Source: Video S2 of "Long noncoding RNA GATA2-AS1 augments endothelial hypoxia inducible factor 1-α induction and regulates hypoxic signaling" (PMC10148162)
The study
The authors deplete GATA2-AS1, an RNA enriched in endothelial cells, with siRNA in human umbilical vein endothelial cells (HUVECs), and test its role in their response to low oxygen, including metabolism, migration and sprouting.

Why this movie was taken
It is one of two time-lapse videos of the spheroid sprouting assay in normoxia (21% O2). siRNA-transfected HUVECs, about 750 per spheroid, were aggregated overnight in hanging drops, then embedded in type I collagen and methylcellulose with VEGFA (100 ng/ml). The two videos have the same caption, so it is unsure whether this one shows control or GATA2-AS1 siRNA. Single greyscale panel, apparently transmitted light; no fluorescent marker is described. 20x objective, 37 °C. The caption states 24 h; no clock is printed and the frame interval is not given. About 91 of the 386 frames are distinct. Scale bar 100 µm.

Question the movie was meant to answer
Does the spheroid form sprouts in normoxia, and if so, when, where and how many?

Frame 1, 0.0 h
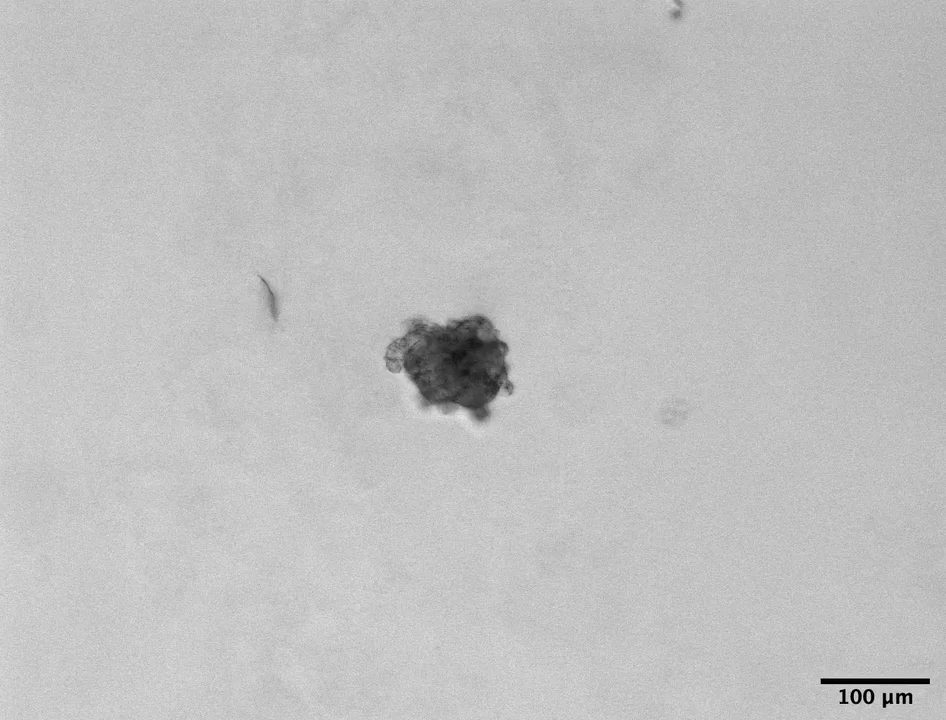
The system is a compact ball of human umbilical vein endothelial cells, held together by junctions such as VE-cadherin and embedded in collagen I as a simple model of angiogenesis. In such spheroids, added VEGFA activates VEGFR2 on surface cells. Some become tip cells, which extend actin-driven protrusions, pull on collagen and cut a path with membrane-bound proteases, while DLL4-Notch signalling holds their neighbours back as followers that lengthen the sprout. At 21% O2, HIF should be largely degraded, so the main drive is the supplied VEGFA rather than a hypoxic response. The experiment asks whether GATA2-AS1 supports this switch from resting aggregate to invading sprout, but we do not know whether these cells received control or targeting siRNA.

The spheroid is now in its pre-invasive state: no process enters the surrounding gel. Its cells are packed densely enough to block light across a mass about 100 µm wide, somewhat small for 750 cells, so some may not have joined. The surface is lumpy, and rounded, paler cells bulge from opposite flanks. These are probably loosely incorporated or blebbing, perhaps dying, cells; their blunt outlines do not suggest tip cells, though they could still spread into the collagen later.

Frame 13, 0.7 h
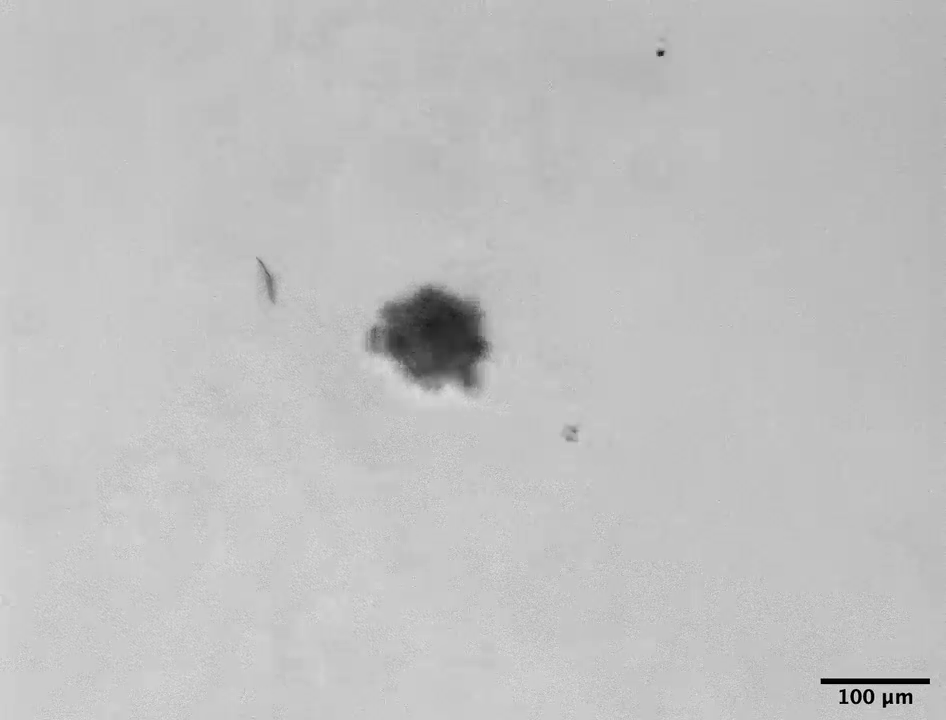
The spheroid is still pre-invasive after about 40 minutes: no thin process leaves its surface, and the blunt lump on its lower flank was there at the start. This fits a lag in which surface cells sense VEGFA and build integrin adhesions to collagen, though neither step is visible here.

The aggregate looks rounder because the cleft between its upper lobes has disappeared. Its cells may be compacting through cadherin adhesion and actomyosin tension, but the spheroid may also have tilted, and defocus now hides individual cells, so its darker, smoother look is not proof. The pale cell on one flank remains attached without spreading.

The spheroid shifts about 30 µm, the nearby fibre about half that, and a loose cell or fragment nearly 100 µm, too fast for typical endothelial crawling. These unequal displacements suggest passive flow in a gel that is still setting or relaxing, which would probably give would-be tip cells little firm anchorage yet.

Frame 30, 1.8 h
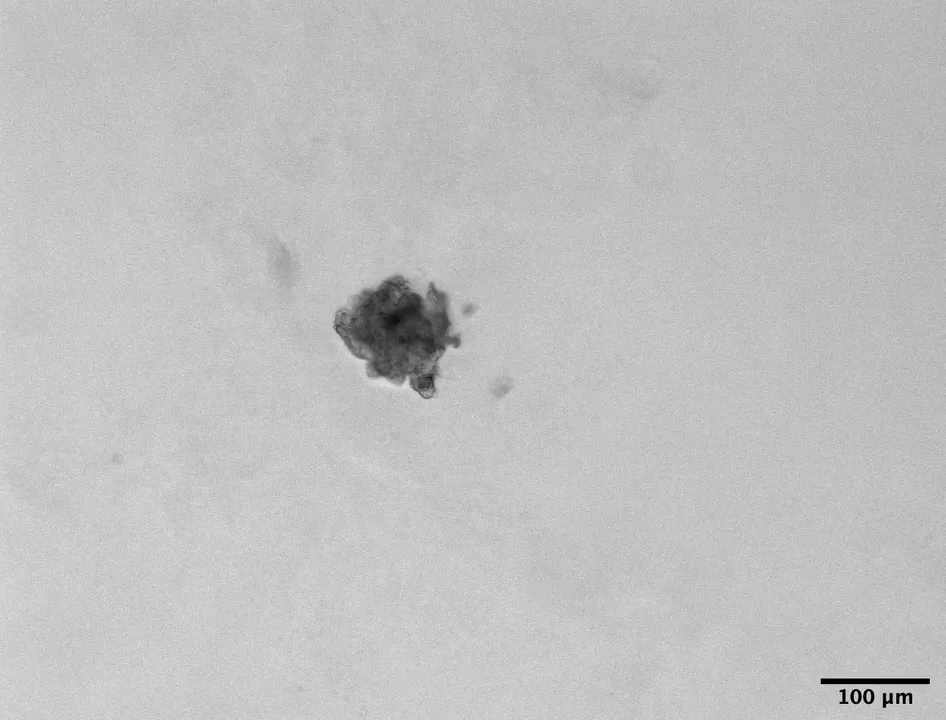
The spheroid is still pre-invasive at 1.8 h: its surface cells have sent no clear sprout into the collagen. Restored focus reveals individual rounded cells and a deeply lobed edge, so the earlier compaction reading is not supported; the smooth outline was largely defocus. The lower lump is a blunt, rounded cell or small cluster about 20 µm across, without a tapering tip or filopodia. On the upper flank, a lobe looks narrower and more pointed over the last few minutes. It could be a cell starting to extend, but a slight tilt would look the same. Small fragments beside this flank are probably poorly incorporated or dying cells.

The fibre and the loose fragment, on opposite sides, have each come roughly 40 µm closer to the spheroid. Endothelial traction could draw collagen inward this way, but such a large movement without visible protrusions more likely reflects settling or flow of soft gel.

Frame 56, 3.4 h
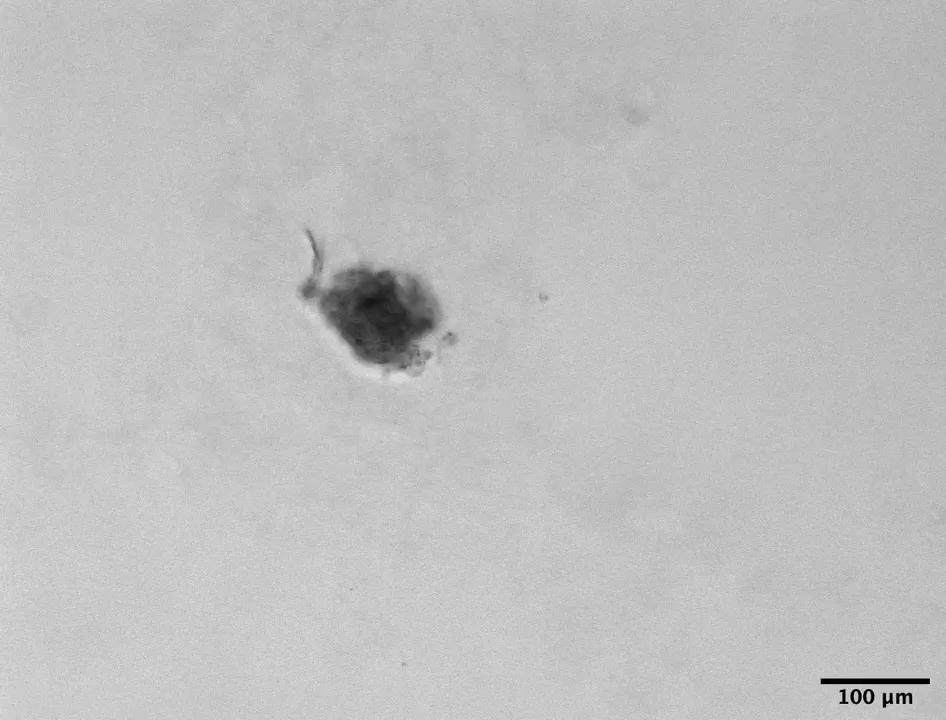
The spheroid still has no convincing sprout at 3.4 h. The thin process that now seems to leave its upper flank is the loose fibre, about 50 µm long, which was already in the gel and has closed in on a rounded cell there. That cell, the pale bulge of earlier notes, became a compact, granular ball by about 2.4 h and stayed blunt, so it is probably loosely attached or dying rather than a tip cell. Whether the fibre is acellular or an elongated cell, and whether they truly touch, is unclear.

The pointed lobe suspected of extending at 1.8 h is gone, so tilt or a transient protrusion fits better than early sprouting. The lower lump has become granular and irregular, perhaps shedding poorly incorporated cells.

The fibre and loose fragment keep converging on the spheroid from opposite sides, and the fragment now lies within about 15 µm of its surface. A second, smaller fragment comes into view farther out on the same side, about 85 µm from the edge. So large an approach, still without visible protrusions, fits a drifting spheroid and settling gel at least as well as endothelial traction on collagen.

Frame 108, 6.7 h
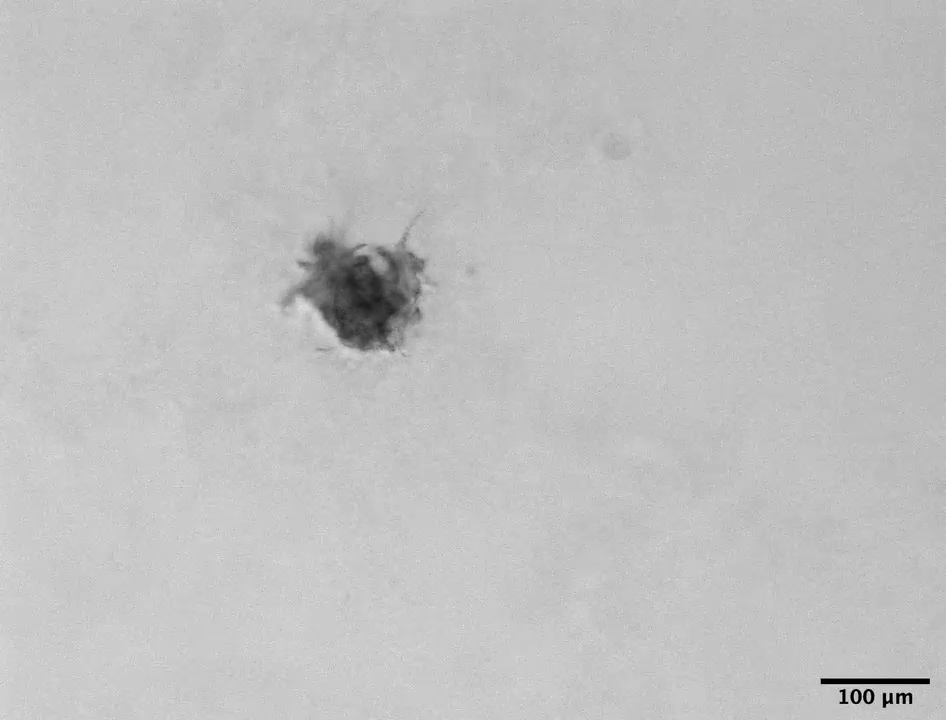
The spheroid has left its lag phase: surface cells now push processes into the collagen, the first convincing invasive activity. It begins around 4.0–4.5 h on the upper flank, where cells spread outward around the base of the fibre. Short spikes become clear on other sides by 5.6 h. By 6.7 h two or three blunt, tapering projections occupy that flank, while a thin process on the opposite shoulder, faint at 6.1 h, reaches about 35 µm. Such a slender process without a visible cell body suggests actin-driven probing by a would-be tip cell, probably under VEGFA drive, rather than a multicellular sprout.

The fibre merges with the spreading cells, so the upper-flank projections may partly be fibre or a recruited elongated cell. The first loose fragment joins the rim by about 5 h and stays there as a dark granular body, so it may be a stray cell taken back by the aggregate. The second fragment closes to about 40 µm from the edge. A more distant body comes about 30 µm closer, near 9 µm per hour, no faster than before protrusions appeared. Traction by the new processes may contribute, but their onset does not speed the convergence, so gel settling or drift remains at least as likely.

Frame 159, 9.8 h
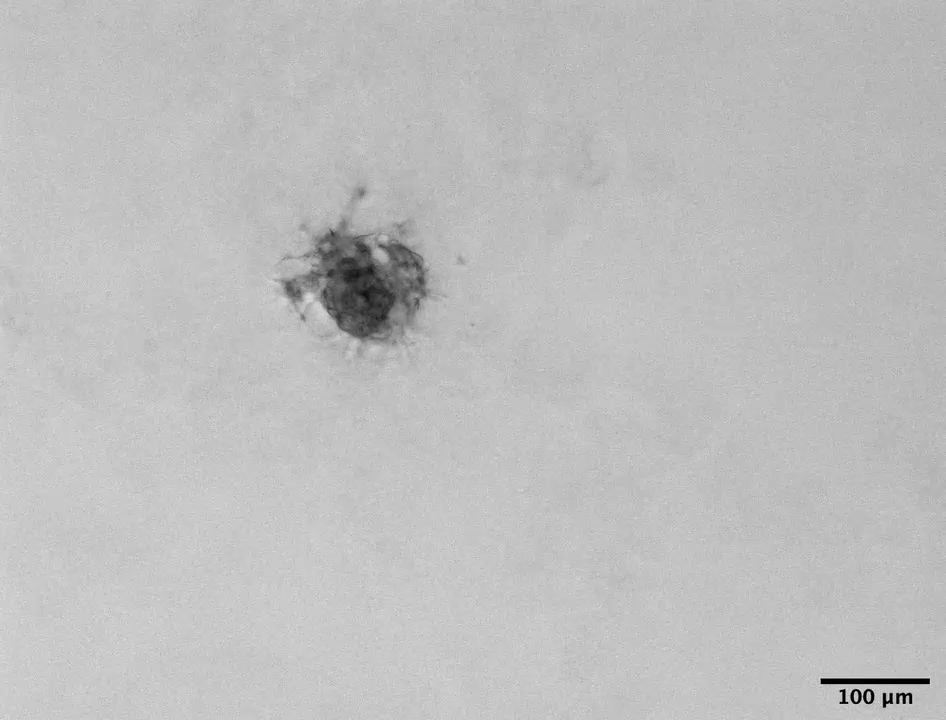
The spheroid moves from scattered probing to fewer, stronger outgrowths, with fine spikes around much of its edge. On the upper flank, the blurred streak of 6.7 h resolves into one process. It is already about 50 µm long as a faint band near 8 h and is no longer by 9.8 h, when it is sharper and ends in a dense knob. Cells are therefore holding this process rather than extending it, and much of its apparent emergence is focus. The knob may be a tip-cell body, and the old fibre may contribute. Next to it, the blunt projection becomes a branched cluster with several spikes, the best candidate for a cell body leading an early sprout.

The slender process on the opposite shoulder shortens to a stub by about 8.8 h. Exploratory protrusions often retract without firm adhesion; DLL4-Notch competition is possible but untested here. The outer cells now form a looser, paler rim around a dense core, suggesting that they are spreading.

The second fragment gains less than 10 µm while the distant body comes about 30 µm closer. Such uneven approach fits drift of the gel as well as traction.

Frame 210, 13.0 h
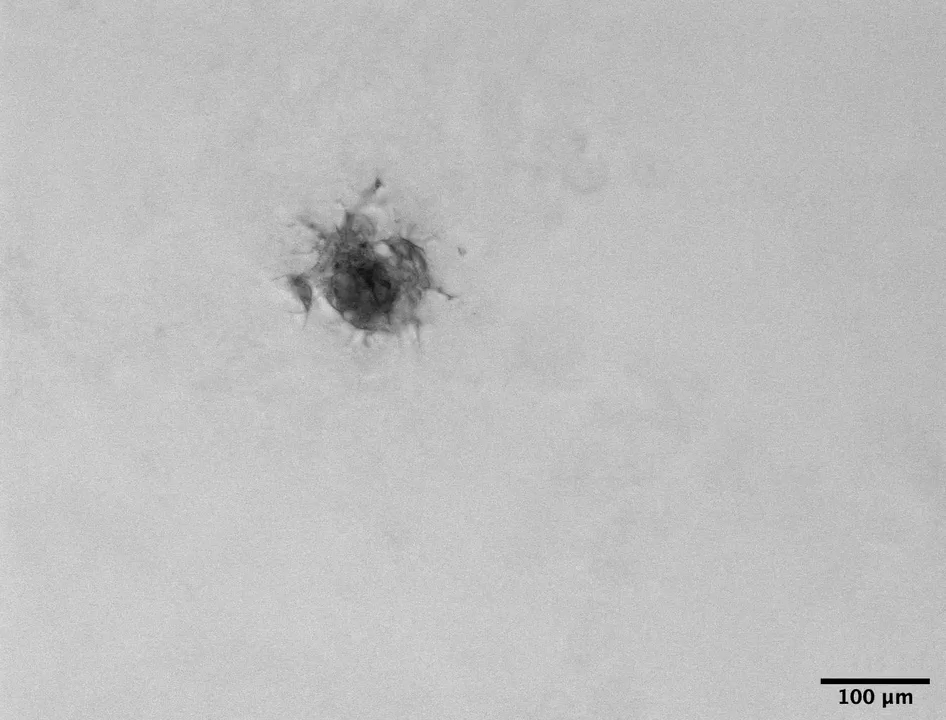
The spheroid is now maintaining and extending selected processes, but still has no clear multicellular sprout. The upper process thickens until about 12 h at roughly 45–50 µm, with its knob at a constant distance from the core, so it is stabilised rather than lengthened. Its shaft then fades while its knob stays dense, through thinning or partly a focus change. A pale rounded body at its base by 13.0 h could be a follower cell bulging or rounding up. On the opposite flank, a new thin process appears by 10.3 h and persists, reaching about 25–30 µm, longer-lived than the retracted shoulder process. Spikes also lengthen on the lower edge.

The branched cluster, my earlier best candidate for a sprout leader, instead becomes a compact spindle with its own processes. From about 11.5 h a pale gap separates its lower half from the spheroid, but grey granular material still lies between its upper end and the rim. It may be a single cell pulling away on a thin tether; nothing shows followers behind it.

The second fragment now holds about 30 µm away, and the distant body comes only about 10 µm closer, so movement of the surrounding gel has slowed.

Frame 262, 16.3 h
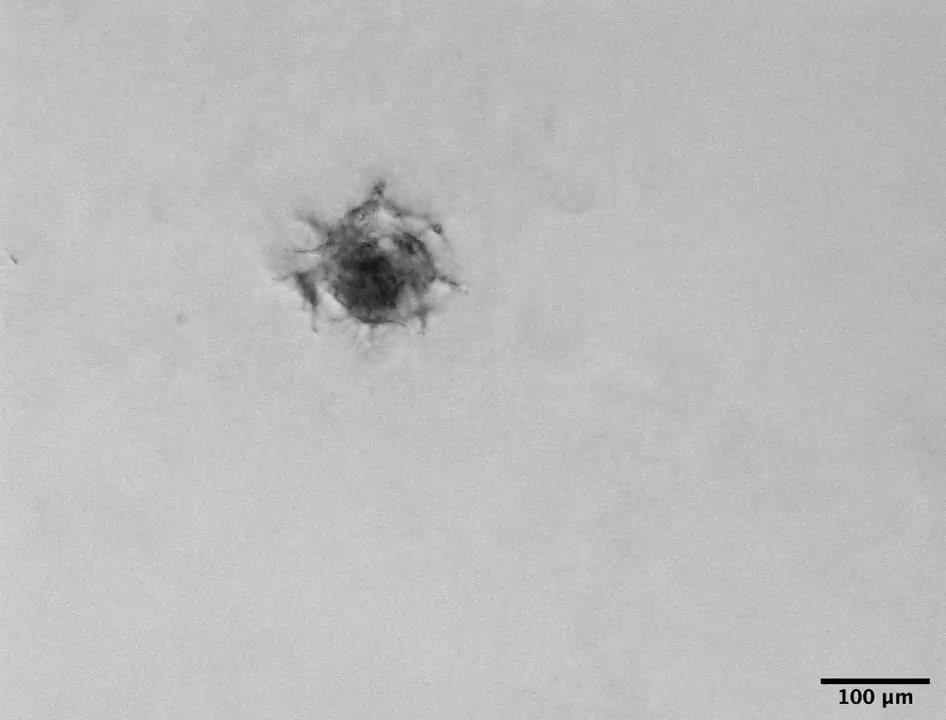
The spheroid is consolidating its boundary outgrowths and anchoring them into the gel. The upper process broadens at its base from about 14.6 h, and by 16.3 h two cell-filled limbs arch over a pale gap beneath its knob. This is the best candidate yet for followers advancing behind a leader, though one spread cell could look alike. The tip does not advance; its knob ends about 10 µm nearer the core, so this is thickening or drawing in rather than invasion.

Beside it, a surface cell's process appears to reach the second loose fragment by 13.6–14.1 h. The fragment then becomes its terminal knob and comes inward, consistent with capture and actomyosin pulling. On the flank above the spindle, a straight process of about 30–35 µm, already present as a faint line, becomes thicker and darker, while the opposite one persists. The spindle elongates to roughly 60 µm, so it is viable and spreading, and grey material still joins its upper end to the rim.

Distant matter on the far side comes about 20 µm closer, faster than in the previous few hours. Traction by the spreading rim cells is a reasonable cause, though drift is not excluded.

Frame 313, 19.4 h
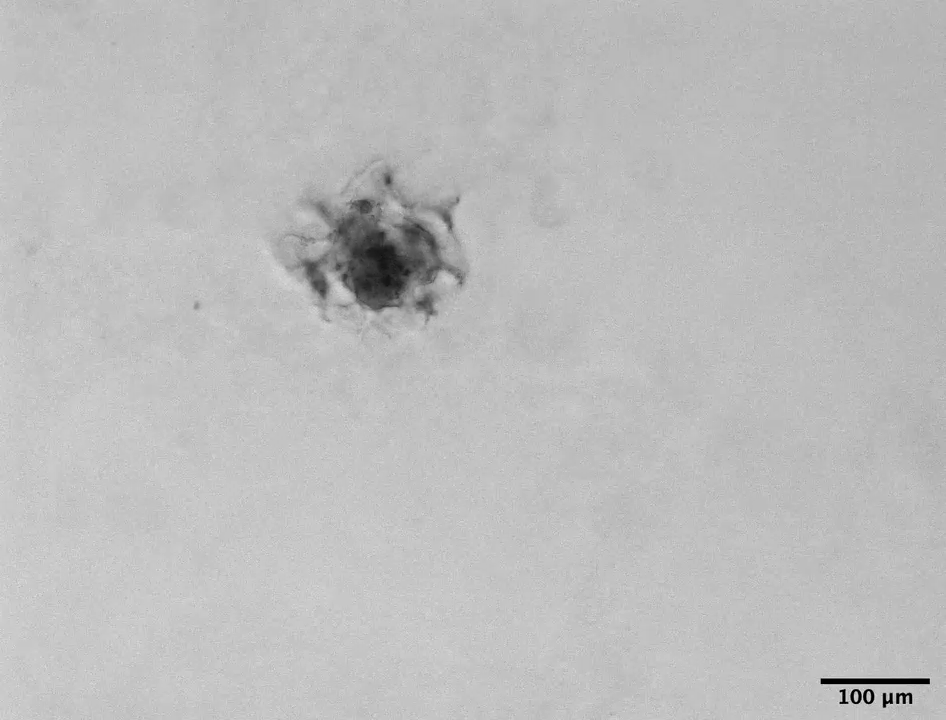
The spheroid's rim cells are remodelling their contacts and gaining little net reach, so there is still no unambiguous multicellular sprout. The upper process sharpens by 17.8 h, then its shaft fades and its knob looks almost isolated, at an unchanged distance from the core, while the pale body at its base becomes dense and compact. My 16.3 h reading of followers advancing behind a leader is therefore weakened; a single stretched cell rounding up fits better, although focus contributes.

Beside it, the cell that seemed to capture the fragment broadens from 18.4 h and sends out a new spike by 19.0–19.4 h, a tip-like response. The processes on both side flanks bend into hooks, and a dense, spiky cell body gathers on the lower flank. Faint curved edges beside the knob and between neighbouring processes may be thin lamellae or collagen pulled taut.

Distant bodies on one side come less than 10 µm closer, but the one opposite comes about 35 µm closer. Even traction around the rim would draw both sides alike, so uneven pulling or gel drift must also act.

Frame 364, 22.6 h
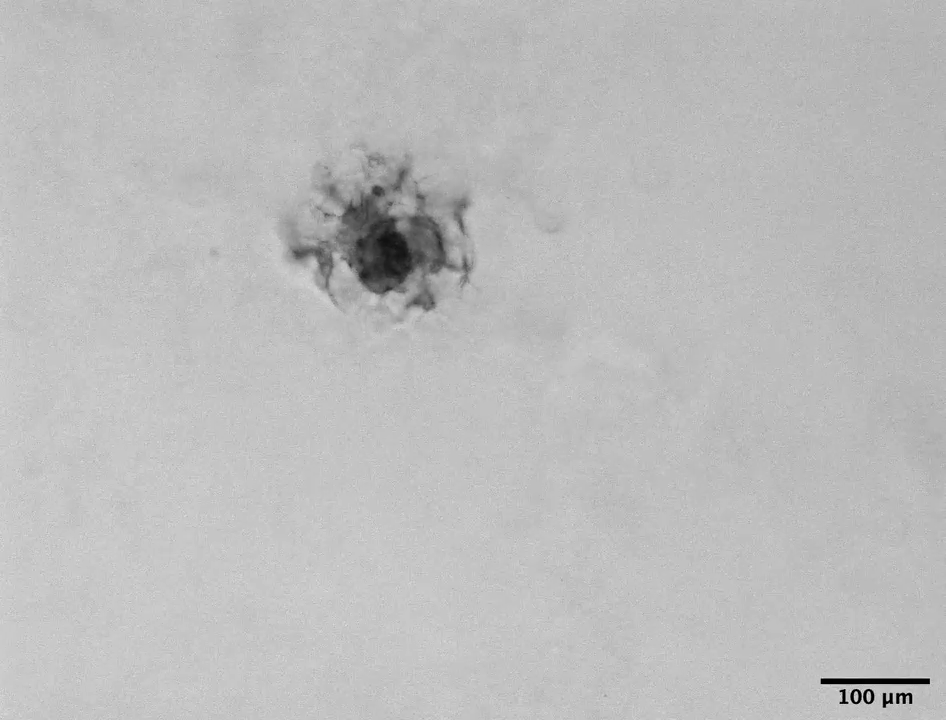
The spheroid's rim cells are branching and linking sideways, but still gain little net reach. The spindle on the side flank sends a thick new arm outward by about 21 h, while its opposite end draws out into a long, curved tail. This makes it a branched, firmly anchored cell, although its continuity with the spheroid remains unclear. On the other flank, the cell that seemed to capture the fragment and the hooked process below it line up along the rim, so they may be forming a contact; overlap would look similar.

The upper flank gains a crown of short, branched processes separated by pale gaps, with small rounded bodies at its edge by 22.6 h that may be blebs or shed fragments. Beneath it, paler lobes become distinct beside a dark core that keeps its size. The area covered by the spheroid and its processes rises by less than a tenth, so rim cells mainly fill and rearrange the zone they already hold.

Distant bodies come about 10–15 µm closer, one of them moving mostly sideways relative to the spheroid, which fits gel drift alongside any traction.

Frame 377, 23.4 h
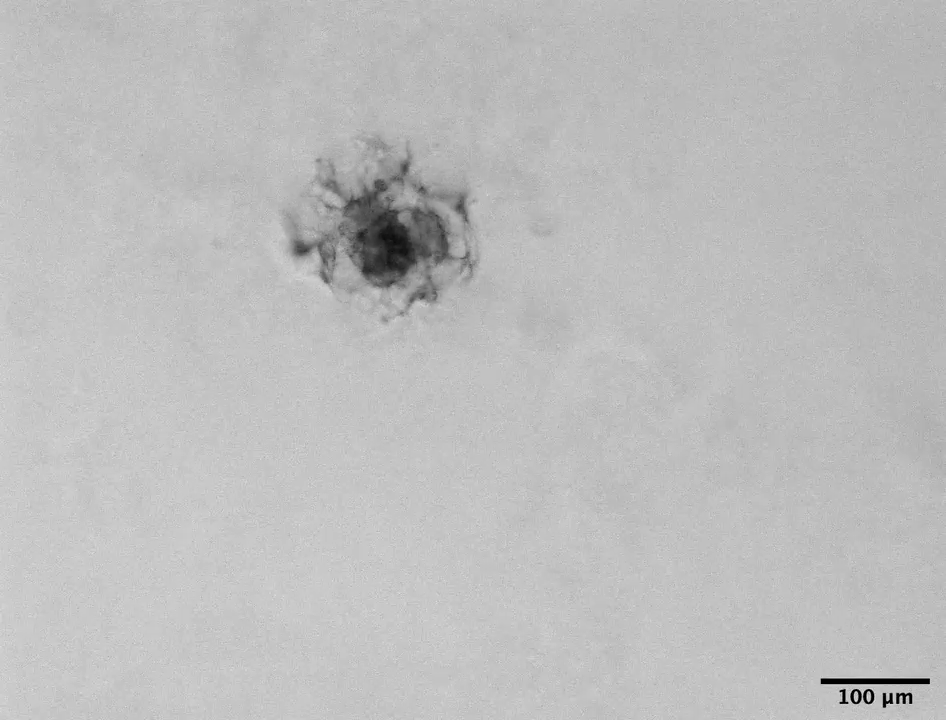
The spheroid's rim cells are still probing and reshaping their processes, with no step toward a long multicellular sprout. The clearest change is on the lower flank, where the dense, spiky cell puts out an irregular, knobbed process by 23.2 h that reaches about 25–30 µm along the rim by 23.4 h. This speed suits actin-driven extension, though pale strands were already there and focus may have revealed part of it. Small rounded, pale bodies beside it may be blebs or spaces between thin processes.

On the flank with the aligned cells, a nearly continuous arch now encloses a pale gap, which modestly supports contact between them. The spindle's curved tail becomes shorter and fainter, through retraction or focus. One distant body comes roughly 10 µm closer while the opposite one keeps its distance, so traction and gel drift remain unresolved.

Overall, the spheroid became invasive from about 4 h around most of its edge, but made mainly short, single-cell outgrowths. Without knowing the siRNA, this cannot be attributed to GATA2-AS1.

